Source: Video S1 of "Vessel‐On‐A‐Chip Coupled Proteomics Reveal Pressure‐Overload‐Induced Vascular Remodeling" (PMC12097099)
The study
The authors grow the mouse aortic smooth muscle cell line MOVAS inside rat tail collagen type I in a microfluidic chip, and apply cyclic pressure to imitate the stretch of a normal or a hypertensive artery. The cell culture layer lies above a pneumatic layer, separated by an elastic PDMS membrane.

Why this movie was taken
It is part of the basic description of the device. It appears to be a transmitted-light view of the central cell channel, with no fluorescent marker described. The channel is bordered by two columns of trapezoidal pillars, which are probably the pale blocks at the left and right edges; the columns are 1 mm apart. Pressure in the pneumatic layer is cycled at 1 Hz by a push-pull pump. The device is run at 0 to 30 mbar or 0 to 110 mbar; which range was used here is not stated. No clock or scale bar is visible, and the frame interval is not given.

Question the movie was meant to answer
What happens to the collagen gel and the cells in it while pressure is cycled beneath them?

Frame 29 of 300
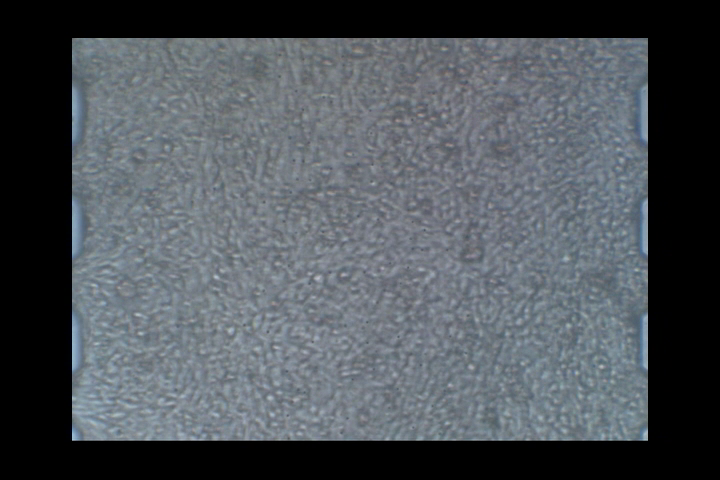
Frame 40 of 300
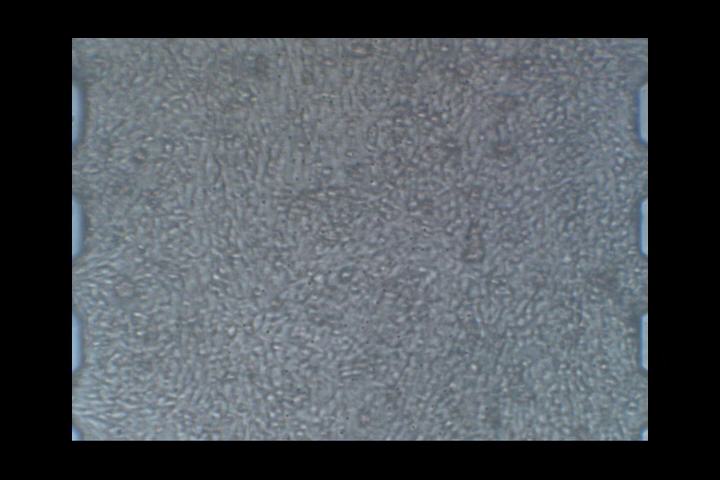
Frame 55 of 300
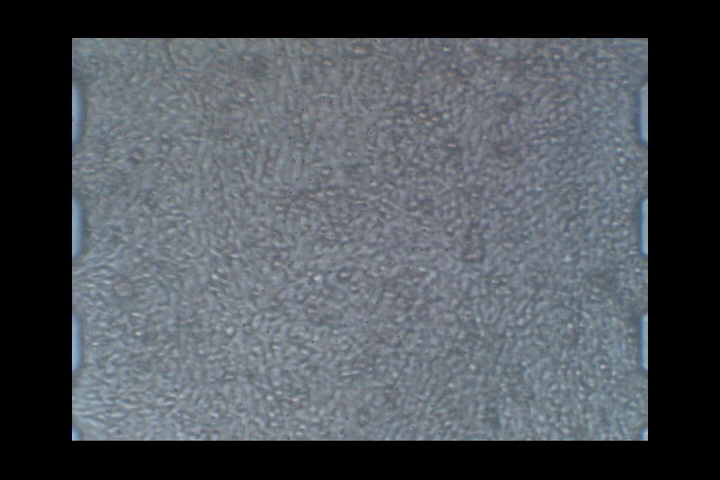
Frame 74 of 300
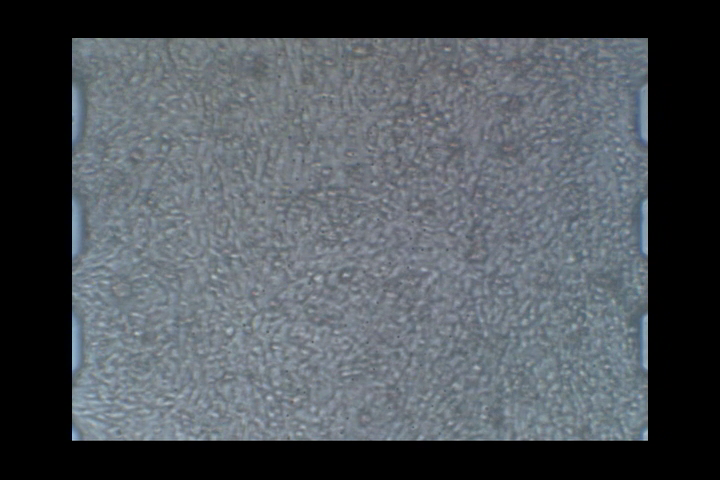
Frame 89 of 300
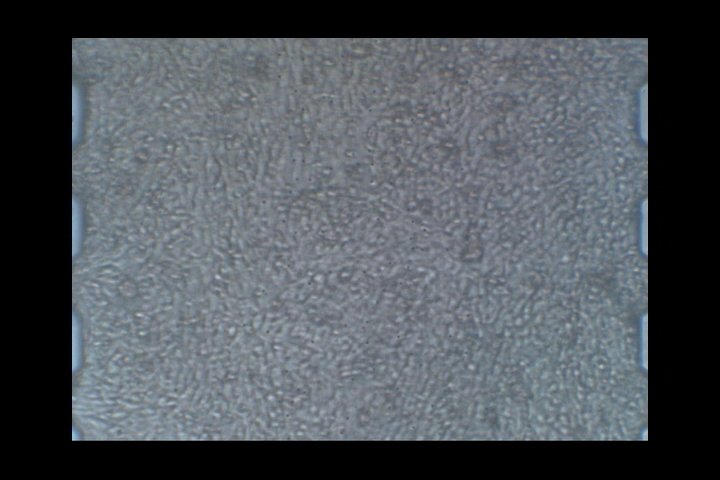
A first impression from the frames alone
The late left recoil may be a sideways sway of the whole layer added to a symmetrical recoil. Seen: stretch is nearly symmetrical, but in every release the right half returns first while midline cells shift 1-2 µm toward the left and the pillars stay fixed. Inference from the values in the notes: averaging the displacements left on the two sides gives about 1.5-2 µm leftward at frames 55, 110, 140 and 204, close to the midline shift. A symmetrical recoil plus a brief leftward translation therefore describes the data as well as a delayed left half. At about frames 77-86 left-side cells still gain slightly as the right starts inward, which weakly favours sway. Possible causes are unequal back-flow of medium in the side channels, an off-centre pressure inlet, or uneven anchorage. Continuity of the gel would also pull the midline along if the left half were simply late, so the two readings are not yet separated. If sway is real, cells receive a small directional shear once per pulse that the intended stretch does not include.

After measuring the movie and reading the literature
Pulsed gel appears to sway sideways while stretching
In this artery-on-a-chip movie, every measured release of pressure shows the middle of the cell-filled gel shifted about one micrometre to one side as well as relaxing, but it is not yet certain whether the gel really slides or only looks that way because it also moves up and down.

First, what is not settled. No test available here can prove that the gel truly slides. When it was checked whether late vertical motion could mimic a slide, stretch plus image sharpness explained the midline motion (R2 0.957) as well as stretch plus stretching rate did (0.948). The cause is also untested.

What is seen is firm. The chip should stretch its cell-filled collagen equally to left and right. At the same amount of stretch, the gel image sits further left during release than during loading in 13 of 13 release states, across 9 of 9 cycles, by 0.34-0.75 px (0.6-1.3 µm) at the midline, against a scatter of 0.015 px. At frame 54 the right has fallen from 4.8 to 1.6 px and the left only from 5.0 to 3.7 px. One cited frame, 204, is at rest.

A late left half and a sideways shift predict different strain, because a shift does not stretch the gel. Left strain falls later than right strain, but it also rises earlier, so it is not a delayed copy. Stretch plus a uniform shift leaves 0.28% of the motion unexplained; a late-left model leaves 1.21%, and a free delay at each position 0.79%. The shift is nearly even over about two-thirds of the channel and in 11 of 11 rows, but fades and reverses beside the right pillars, so 'whole layer' is too wide.

Artefacts were checked. Both movies show a top-to-bottom lag of about 0.11 cycle, as row-by-row camera read-out would give. It matters for anyone timing strain here, but it runs along the other axis. The pillars do not shift with the gel.

In the only other movie, beads in cell-free gel, the midline shifts the other way in 8 of 9 release states and 8 of 8 cycle means, by up to 0.37 px. Cells are therefore not needed for a sway, and its direction is not fixed to the camera. That argues against a microscope-fixed tilt, though a tilted chip remains possible. Bead edges could not be tracked, and the competing models barely differ there.

The simplest inference is an imbalance in each chip, such as unequal back-pressure in the two medium channels. Neither pressure nor anchorage was measured, and two recordings cannot show a general rule.

The paper does not report this; its strain measure is peak-to-peak travel pooled over both sides, which discards phase. The nearest paper opened, StretchView, documents unwanted vertical motion and uneven contraction in a membrane stretcher, not a sideways shift. This is a calibration warning of modest size, about a sixth of the peak side displacement, with unknown effect on cells.

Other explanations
1) Apparent shift from vertical motion seen along a slightly tilted axis, or refraction by the bulging membrane. For: sharpness changes about 5% per cycle and lags stretch; sharpness + stretch fits the midline in both movies (R2 0.957 main, 0.879 beads, vs 0.948 and 0.831 for stretching rate), and the sharpness coefficient has the same sign in both (7.7, 3.5). Against: the shift stays flat to about x=63 although a dome should rise least near pillars, and its direction reverses between movies, where a microscope-fixed tilt should not; tilt of an individual chip remains possible, and sharpness is not a calibrated height. About 30%.
2) Left half simply recoils late. For: displacement at x=97 falls 0.10 cycle later than at x=488; left strain falls 0.05 cycle later than right. Against: left strain also rises earlier; the midline moves with the sides; delay fits are about 3-4 times worse. About 10% as the main account.
3) Row-by-row camera read-out. Real in both movies, but acts along y; about 2%.
4) Chip or stage movement. Pillars show at most 0.07 px, wrong direction; about 2%.
5) Active cell contraction. Not needed for a sway, since cell-free bead gel shows one; not tested in the cell gel.

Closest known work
Nearest opened: PMC11884571 StretchView (by keyword). Same kind: a stretching device with unwanted motion added to the intended strain (vertical displacement of the membrane) and unequal lateral contraction put down to chamber layout or friction. Different: a 2D membrane, displacement zero at the stretch centre, and no sideways, rate-dependent shift in the passages read.
PMC12097099 (source, opened): same device; symmetrical peak-to-peak deformation only.
PMC6481729 (by keyword): pillar-confined gel chip, cites controlled uniform uniaxial strain; no lateral translation in the passages read.
PMC11468947 (by keyword): pillar-confined gel beating chip, 7-12% strain; no within-cycle sway in the passages read.
PMC7005075, PMC4605784, PMC10539030, all by keyword: no sway; the last only notes gels in such chips are poroelastic.
Left as new: a centre shift that differs between loading and release, in a pillar-confined 3D gel, opposite in two movies.

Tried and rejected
Dense optical flow was too slow for all states; where it ran it roughly agreed with block tracking in the cell movie, but not at the edges of the bead movie. First row-by-row hysteresis seemed to show opposite sides at top and bottom; that was row read-out lag and went away once each row was timed on its own strain. Threshold pillar edges moved up to about 1 px, but left and right move oppositely, i.e. brightness or focus change. Bead tracking near edges was too noisy. Pressure range of either movie could not be determined. Nine literature searches found no report of this sway.

